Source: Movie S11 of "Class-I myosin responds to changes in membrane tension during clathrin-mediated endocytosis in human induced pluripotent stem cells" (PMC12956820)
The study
The authors use genome-edited stem cells to ask what the class-I myosin Myo1E does at endocytic sites, and compare cells with and without Myo1E at different membrane tensions.

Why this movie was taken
It belongs to the osmotic shock series. Hypotonic solution was added to 75 mOsm (the strongest shock; isotonic is 300 mOsm) to swell the cells and raise membrane tension; imaging began about 10 s after addition. Genotype is unsure: the caption says Myo1E knockout, but the label in the frames says "Control", which would match Movie S9. TIRF imaging of the plasma membrane, left to right: AP2-RFP (endocytic coat; magenta in merge), Dnm2-GFP (dynamin2, vesicle scission; green), ArpC3-JF635 (Arp2/3 complex subunit, branched actin; cyan), merge. Single channels are grey. One frame per second for 5 min, played at 10 fps; the clock in the merge runs 00:00 to 05:00. Scale bar 5 µm according to the caption.

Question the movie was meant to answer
Under strong hypotonic shock, where is the Arp2/3 complex, does its distribution change over time, and how does it relate to the endocytic sites?

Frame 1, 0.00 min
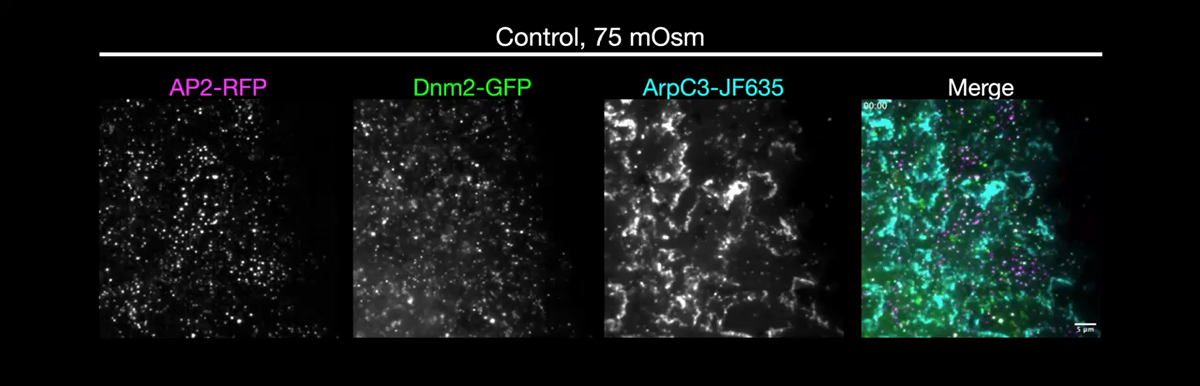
These stem cells are taking up membrane by clathrin-mediated endocytosis. AP2 links clathrin to PIP2 and cargo at the plasma membrane, the coat bends the membrane into a pit, and dynamin2 gathers at the neck and cuts the vesicle free. In stem cells tagged the same way, Arp2/3 joins a subset of sites, mostly late and often at stalled ones, while about 30% of events finish without detectable actin [PMC9217951]. Myo1E, a membrane-binding motor, may help that actin assemble or transmit force. Dilution to 75 mOsm draws water in and should stretch the membrane, so the test is where Arp2/3 goes under that load. The label reads Control but the caption says knockout; the labels in the neighbouring files are displaced from their captions too, so Control is probably right, but a single genotype cannot show what Myo1E does.

About 10 s after the shock, coats are abundant across the adherent surface, and dynamin2 forms many puncta over a diffuse pool. Most of the bright ArpC3 is not at pits: it lies in winding bands, arcs and dense patches several micrometres long, probably ruffle- or lamellipodium-like networks at the membrane. Many coats carry dynamin2, but at this stage ArpC3 spots meet them no more often than by chance, and clusters of AP2 sit in ArpC3-poor membrane. Isotonic cells of the same series also keep most ArpC3 outside coats, so the networks as such need not come from swelling.

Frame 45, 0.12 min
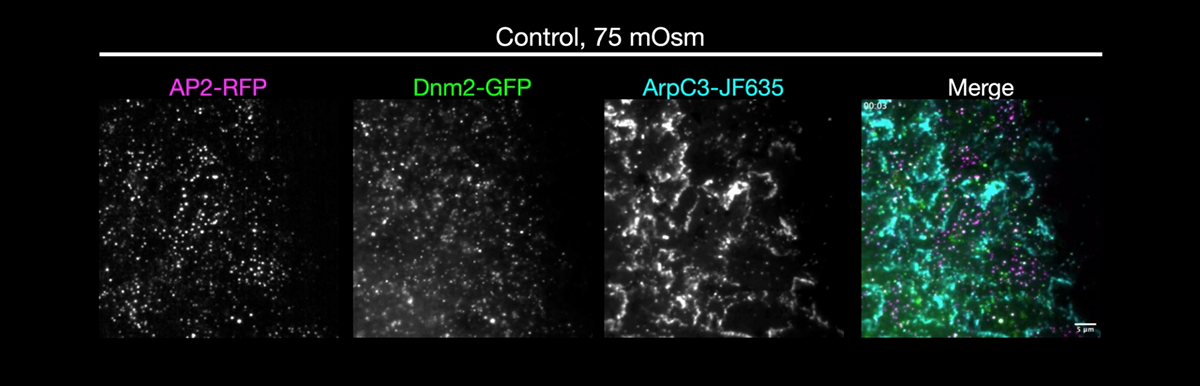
The endocytic machinery and the large Arp2/3 networks are essentially unchanged, which is expected because only about 3 s pass on the movie's clock. In mammalian cells a coat usually takes tens of seconds to mature, so most AP2 sites should persist over this step, and they do. The dynamin2 puncta also largely keep their places, and no scission event can be followed with confidence.

The ArpC3 bands, the dense central patch and the arc beside it keep their outlines, with no clear advance, retraction or break-up. At lamellipodial rates of a few micrometres per minute, a front would move only about 0.1 to 0.2 µm in this time, so active assembly could easily be missed. The AP2 clusters still sit mainly in ArpC3-poor membrane, so the separation between most Arp2/3 and most coats is not a one-frame coincidence. Any redistribution caused by swelling must be slower than this, or began before imaging.

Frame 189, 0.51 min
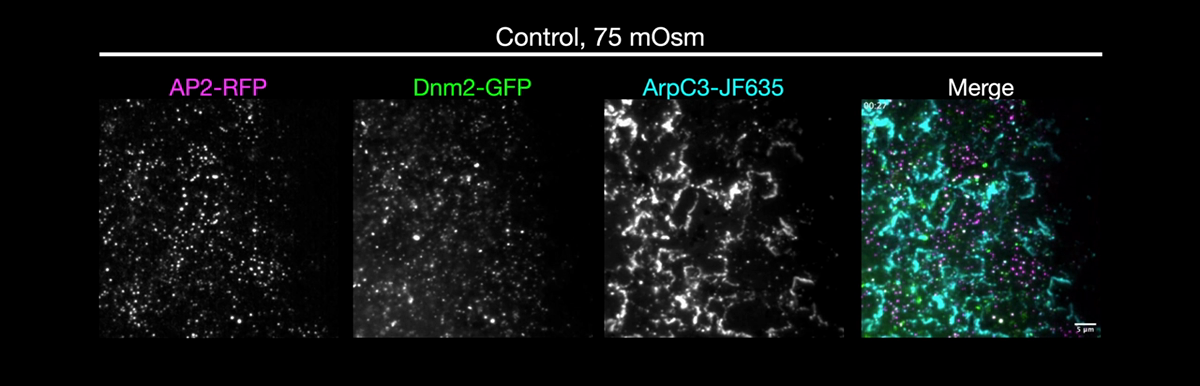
Arp2/3-built actin is reorganising within half a minute of swelling, while the endocytic coats largely stay put. The dense central ArpC3 patch thins progressively into narrower strands, and the neighbouring arc sharpens into a nearly complete loop. Below them, scattered ArpC3 patches give way to thin, angular lines, clearest over the last 10 s or so. Branched networks elsewhere turn over in seconds to tens of seconds, so this probably reflects disassembly in the patches and new nucleation along narrow membrane zones. Swelling could also press folds or cell margins closer to the coverslip, changing what TIRF detects without new assembly.

The AP2 clusters keep their positions in ArpC3-poor membrane and do not visibly gain ArpC3 as a group, so most of the reorganising Arp2/3 is not moving onto coats. Of about 80 sites that carry both AP2 and dynamin2, roughly one in eight has an ArpC3 spot, only slightly more than chance overlap would give, and coats without dynamin2 almost never have one. Persistent AP2 fits ordinary coat lifetimes as well as slowed uptake, so stalling cannot yet be claimed.

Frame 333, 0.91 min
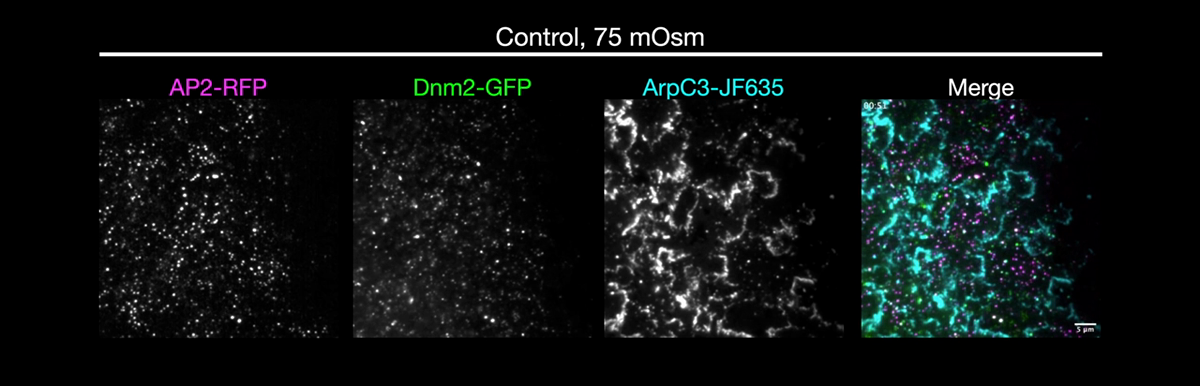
Arp2/3-built actin keeps condensing into narrow lines, at nearly the same pace as before. Over these 24 s the central ArpC3 patch loses about another fifth of its share of the signal, the angular bracket strengthens while the haze beside it fades, and a dotted strand below the loop becomes a nearly continuous thread. The loop and bracket hold their positions. A front advancing at 2 µm per minute would have moved about 0.8 µm, enough to notice, so the freely advancing lamellipodia I first suggested now look less likely for these structures. Branched networks probably persist at fixed membrane zones, such as folds or contact margins, while the broader networks disassemble. Swelling that changes membrane contact with the coverslip could look similar in TIRF.

AP2 clusters still occupy ArpC3-poor membrane without visibly recruiting Arp2/3 as a group, and only about one in seven of the sites with AP2 and dynamin2 has an ArpC3 spot. Many coats now appear to have lasted most of the 51 s, which fits slowed maturation, but ordinary lifetimes can also be that long. The dimmer dynamin2 may reflect bleaching as much as lost recruitment.

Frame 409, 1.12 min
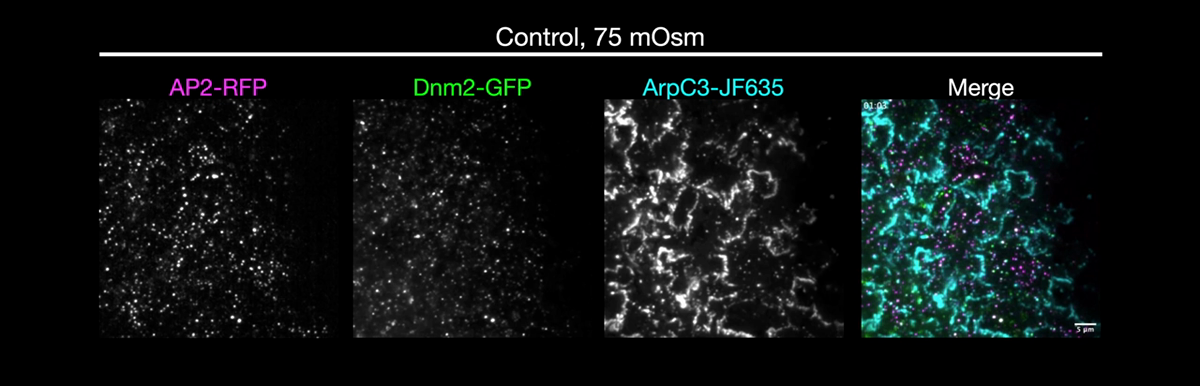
Arp2/3 networks keep their layout over these 12 s but are still condensing: the bracket and the thread below the loop each gain about a tenth or more of their share of the ArpC3 signal while the central patch loses a little more, and the loop and the paired strands around the bare oval hold their outlines. Because branched actin elsewhere turns over in seconds to tens of seconds, holding shape for about a minute probably means that Arp2/3 is continually lost and replaced at the same membrane zones, though unusually stable filaments would look the same. The latest image has a hazier ArpC3 background, but the whole ArpC3 channel brightens with it and the lines stay equally sharp, so I would not read it as Arp2/3 release.

AP2 clusters persist in ArpC3-poor membrane, and the brightest coats are still in place. One small ArpC3 spot near the thread rises from almost nothing within about 12 s, on an AP2 coat that has only weak dynamin2. That is what actin assembly at a pit would look like, although no scission follows within this interval.

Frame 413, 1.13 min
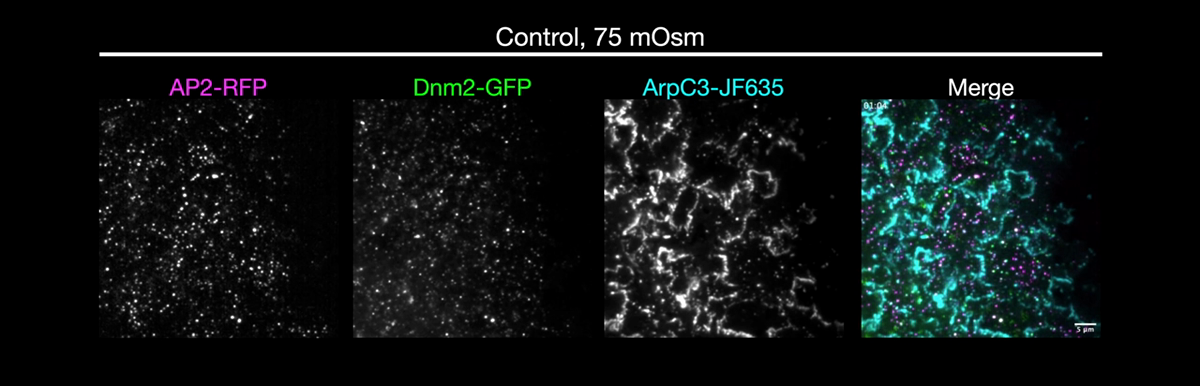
The system does not visibly change over this step, which spans only about one second on the movie's clock. The ArpC3 loop, the bracket, the paired strands around the bare oval and the thread below the loop all keep their outlines. One second is too short to show the replacement of Arp2/3 that I proposed for these lines, so it neither supports nor weakens that idea. AP2 coats and the brighter dynamin2 spots also hold their places, and no site shows a convincing scission.

The ArpC3 haze noted just before has already cleared, while the lines are equally complete and equally sharp. Arp2/3 released from the networks would be unlikely to vanish this fast without the lines changing, so a momentary brightening of the ArpC3 channel is the better explanation. Most Arp2/3 is still in the linear networks, with the main AP2 clusters in the ArpC3-poor membrane between them.

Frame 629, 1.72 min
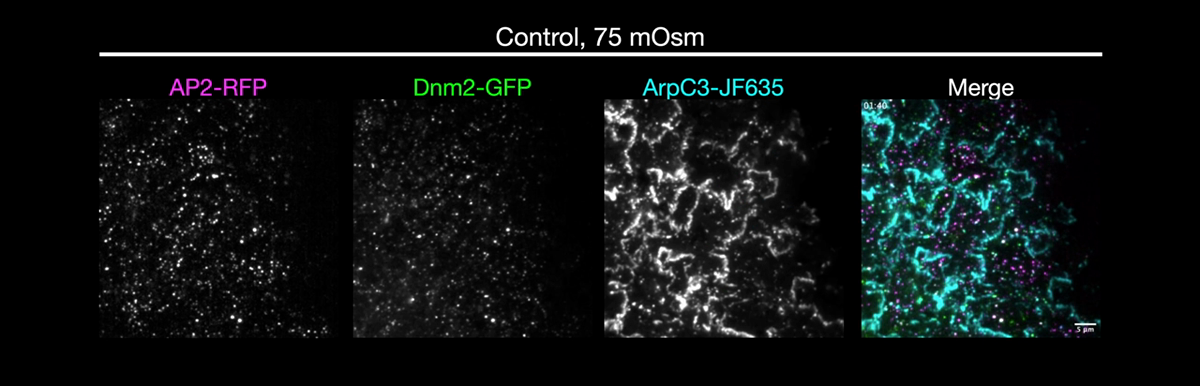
Arp2/3 networks are still remodelling slowly at fixed membrane zones, line by line. Over these 36 s the upper part of the right strand beside the bare oval and the oval's lower rim each gain roughly 30% of their share of ArpC3, while the middle of the left strand loses about a quarter. The diffuse ArpC3 between oval and loop resolves into a bright, continuous V. The loop, bracket and thread stay in place, although a front moving at 2 µm per minute would have travelled about 1.2 µm. This favours local nucleation along folds or contact margins over advancing lamellipodia, although closer membrane contact with the coverslip could also brighten these lines.

The AP2 clusters remain in ArpC3-poor membrane, with no collective Arp2/3 recruitment. Small ArpC3 spots still come and go between the lines, so brief assembly at some pits remains possible. Diffuse dynamin2 fades, probably through bleaching or reduced out-of-focus signal, while its bright puncta persist; this does not establish a change in scission.

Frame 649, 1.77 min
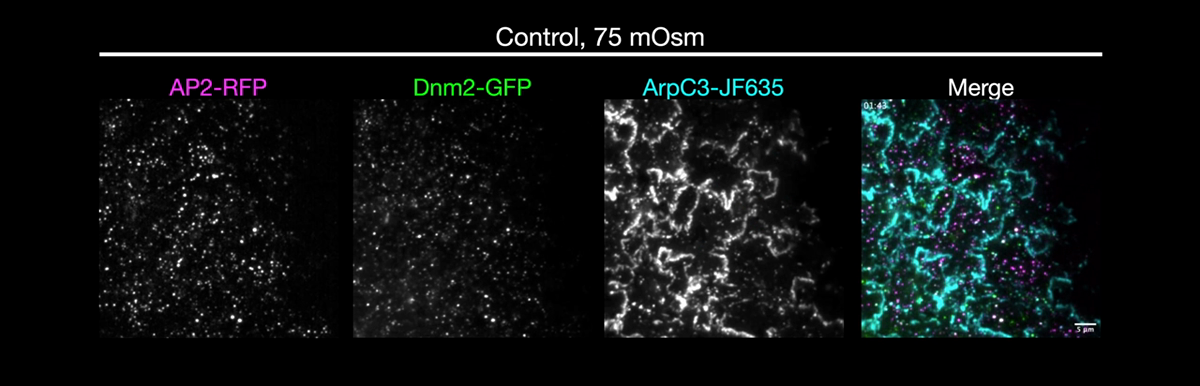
Neither the Arp2/3 networks nor the endocytic machinery visibly changes over this step, which spans about 3 s on the movie's clock. The V, the loop, the bracket and both strands around the bare oval keep their outlines, so the slow remodelling of the previous 36 s does not show up at this timescale. There is no sudden collapse or surge of branched actin, but Arp2/3 exchange within the lines could continue unseen. The faint ArpC3 haze in the latest image comes with a brighter ArpC3 channel overall and no loss from the lines, so it is not released Arp2/3.

AP2 clusters remain in ArpC3-poor membrane, and the few bright spots carrying all three proteins persist. Dynamin2 recruitment at mammalian pits usually lasts longer than 3 s, so their persistence does not show that scission is stalled. Most Arp2/3 is still in the linear networks, with only a minority at coats.

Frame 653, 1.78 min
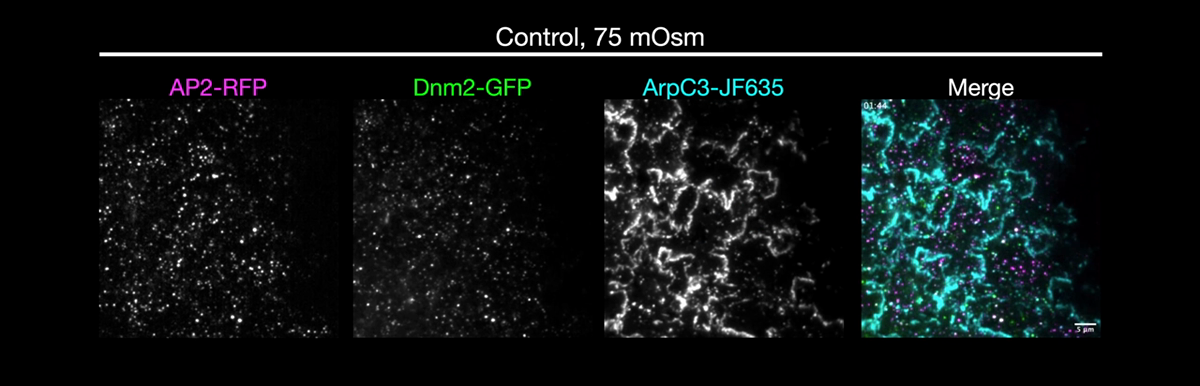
The system does not visibly change over this step, as expected for about one second on the movie's clock. Arp2/3 keeps the same arrangement: the V, the loop, the bracket and both strands around the bare oval hold their outlines, and no line breaks, extends or joins another. Small ArpC3 spots between the lines differ only at the level of frame-to-frame flicker, so I would not count any as actin assembling at a pit. One second is too short to reveal exchange of Arp2/3 within the lines, and it leaves open whether they are folds, contact margins or membrane pressed closer to the coverslip.

AP2 coats and the brighter dynamin2 puncta also keep their places, with no convincing scission. The main AP2 clusters remain in ArpC3-poor membrane, so most Arp2/3 is still in the linear networks.

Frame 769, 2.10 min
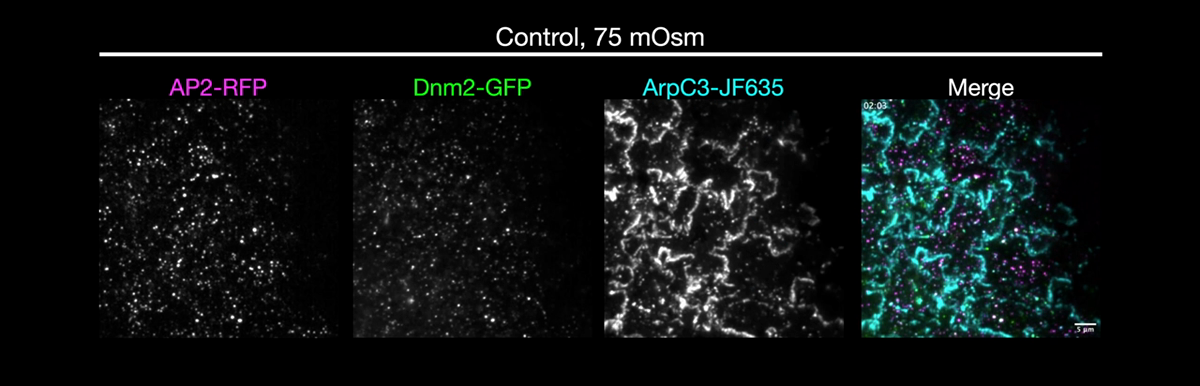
Arp2/3 networks are being edited locally at fixed membrane zones over these 19 s, while the overall layout persists. The middle of the left strand beside the bare oval loses roughly 30% of its share of ArpC3 and opens into a gap, yet the oval's upper left edge, lower rim and right strand hold. Beside the loop, a short bright hook gains about a fifth over the same time. Loss in one stretch and gain in another nearby fit local actin turnover better than unusually stable filaments, although local membrane lifting out of or settling into the TIRF field could look similar. The dense patch below the bracket thins slightly, and the arms of the V separate more clearly, while the loop, bracket and thread barely move.

The lost ArpC3 does not visibly reappear on the AP2 clusters, which keep their places in ArpC3-poor membrane. Of two bright coats beside the thread, one carries AP2 and dynamin2 with no ArpC3 and the other carries all three. Both last the whole interval, which could reflect slow or stalled sites but also ordinary long-lived coats.

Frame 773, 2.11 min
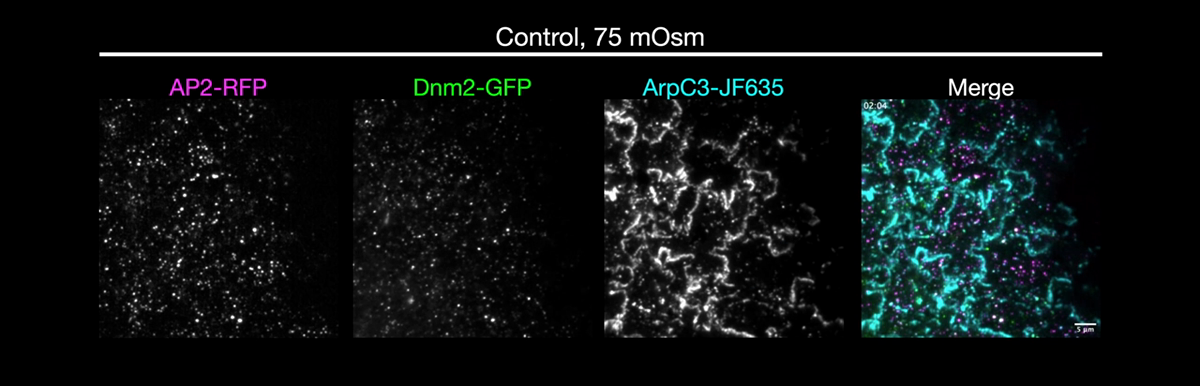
The system does not visibly change over this step, which spans one second on the movie's clock. The Arp2/3 networks keep their outlines: the V, loop, bracket and thread are as they were, and the gap in the left side of the ring around the bare oval neither refills nor widens. The local loss described over the previous 19 s is therefore too gradual to see from one second to the next, with no sign of abrupt severing or collapse. That fits piecemeal turnover of branched actin, but slow lifting of the membrane out of the TIRF field would look the same.

The small ArpC3 spots between the lines differ only by flicker, so none counts as actin newly assembling at a pit. AP2 clusters remain in ArpC3-poor membrane and the brighter dynamin2 puncta hold their places, with no convincing scission.

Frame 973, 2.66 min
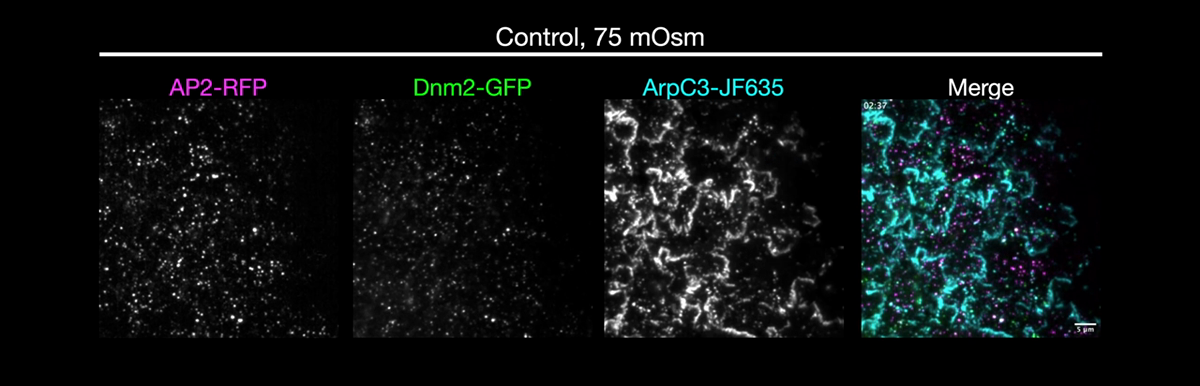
Arp2/3 networks are rebuilt line by line over these 33 s, while a new population of small ArpC3 spots begins to gather near the sparse edge. In the strip on the far side of the lower AP2 cluster from the thread, ArpC3 rises by nearly half as dots and short rods appear there. Around the bare oval the left gap persists, but the lower rim becomes more continuous and the right strand stays strong. The thread loses about a fifth of its share and starts to fragment. To the left of the ring, one thick strand remains but gains short side branches. Loss and gain on neighbouring stretches fit local differences in nucleation and disassembly better than uniform collapse, though changing membrane contact could contribute.

The new spots are probably small branched-actin assemblies, but few of them coincide with AP2 or dynamin2, so most cannot be assigned to pits. The main AP2 clusters still lack collective Arp2/3 recruitment, and many bright coats persist. One coat near the thread, already fading in AP2, loses its dynamin2 peak within about 6 s, as a scission would. Dynamin2 puncta otherwise remain over a fading diffuse pool, so scission rates cannot be judged.

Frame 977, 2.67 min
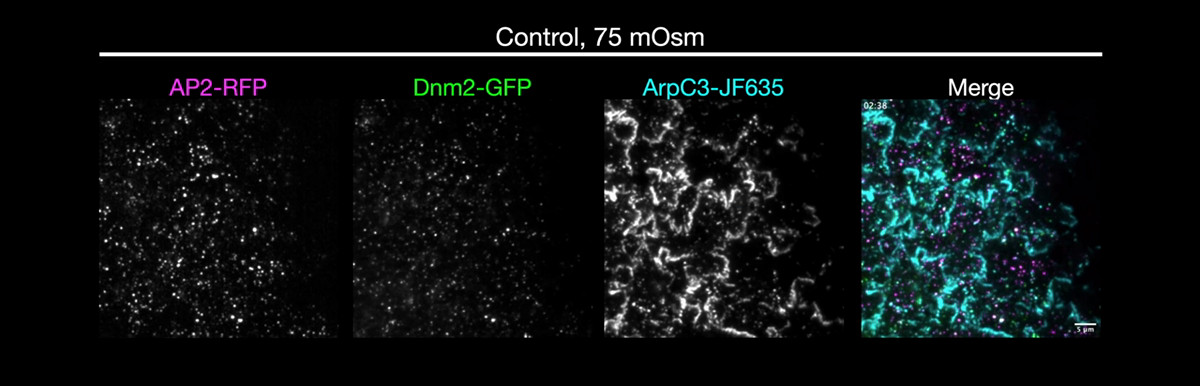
The system does not visibly change over this step, which spans one second on the movie's clock. The Arp2/3 networks keep their layout: the V, the loop, the bracket and the right strand beside the bare oval hold their outlines, and the broken stretches neither refill nor lose more ArpC3. The line-by-line breakup and rebuilding of the previous 33 s therefore shows no abrupt step here, which fits gradual turnover of branched actin but also slow changes in membrane contact with the coverslip.

Most of the small ArpC3 spots between the lines reappear in the same places, so they are real structures rather than single-frame noise. One second cannot tell network remnants from actin at pits, although a few still coincide with AP2 and dynamin2. The main AP2 clusters remain in ArpC3-poor membrane, and no site shows a convincing scission.

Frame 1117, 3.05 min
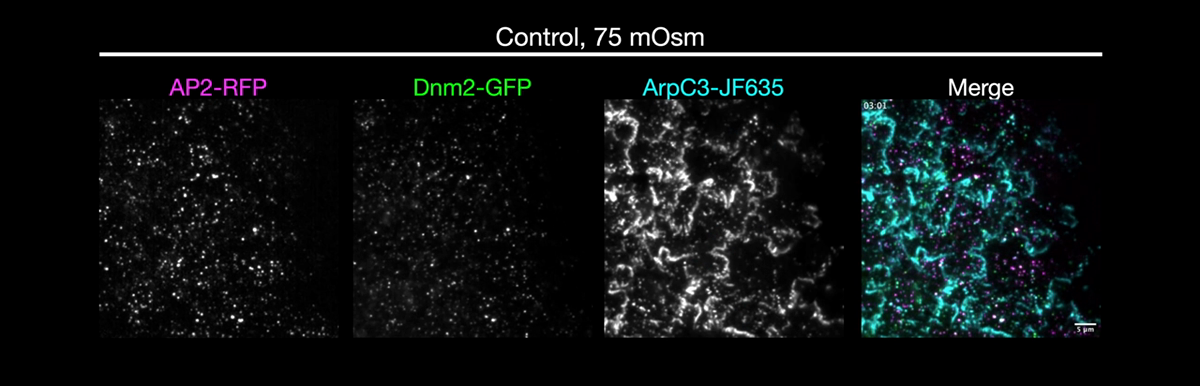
Arp2/3 networks continue to change locally at fixed membrane zones over these 23 s, without moving as fronts. The right strand beside the bare oval, until now the most durable side of that ring, loses about a fifth of its share of ArpC3 toward its upper end, while its lower stretch stays bright. The thread also thins further. The V, the loop and the bracket keep their positions and most of their signal. These local losses are probably disassembly slightly outpacing renewed nucleation, or membrane easing out of the TIRF field; bleaching or focus would have dimmed the neighbouring stretches as well.

In the strip beyond the lower AP2 cluster, small ArpC3 spots and short rods go on accumulating, and the strip's share of ArpC3 rises by about a quarter. One bright, long-lived coat within this strip, rich in AP2 and dynamin2, is also gaining ArpC3. Most coats in the cluster itself still lack it, so Arp2/3 lost from lines does not visibly collect on coats as a group. Many of the brightest AP2 spots last the whole interval, which is compatible with slowed maturation, yet without a pre-shock comparison of these cells it does not demonstrate it.

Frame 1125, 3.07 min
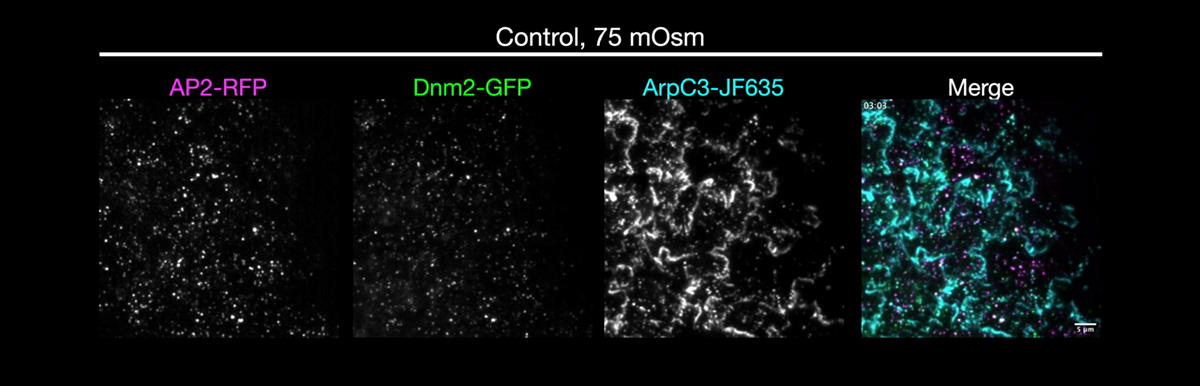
The system does not visibly change over this step, which spans about 2 s on the movie's clock. The Arp2/3 networks keep their layout: the loop, the bracket, the V and the thinned right strand beside the bare oval hold their outlines, and no line breaks, extends or refills. The faint ArpC3 haze at the start clears within a second, and it lightens the whole ArpC3 channel without blurring the lines, so it says nothing about Arp2/3 release. The right strand stays narrow and dim toward its upper end once the haze has gone, so the haze does not explain its thinning.

Most small ArpC3 spots between the lines persist, and their differences are no larger than flicker. The main AP2 clusters remain in ArpC3-poor membrane and the bright dynamin2 puncta stay in place, but 2 s is too short to judge maturation or scission.

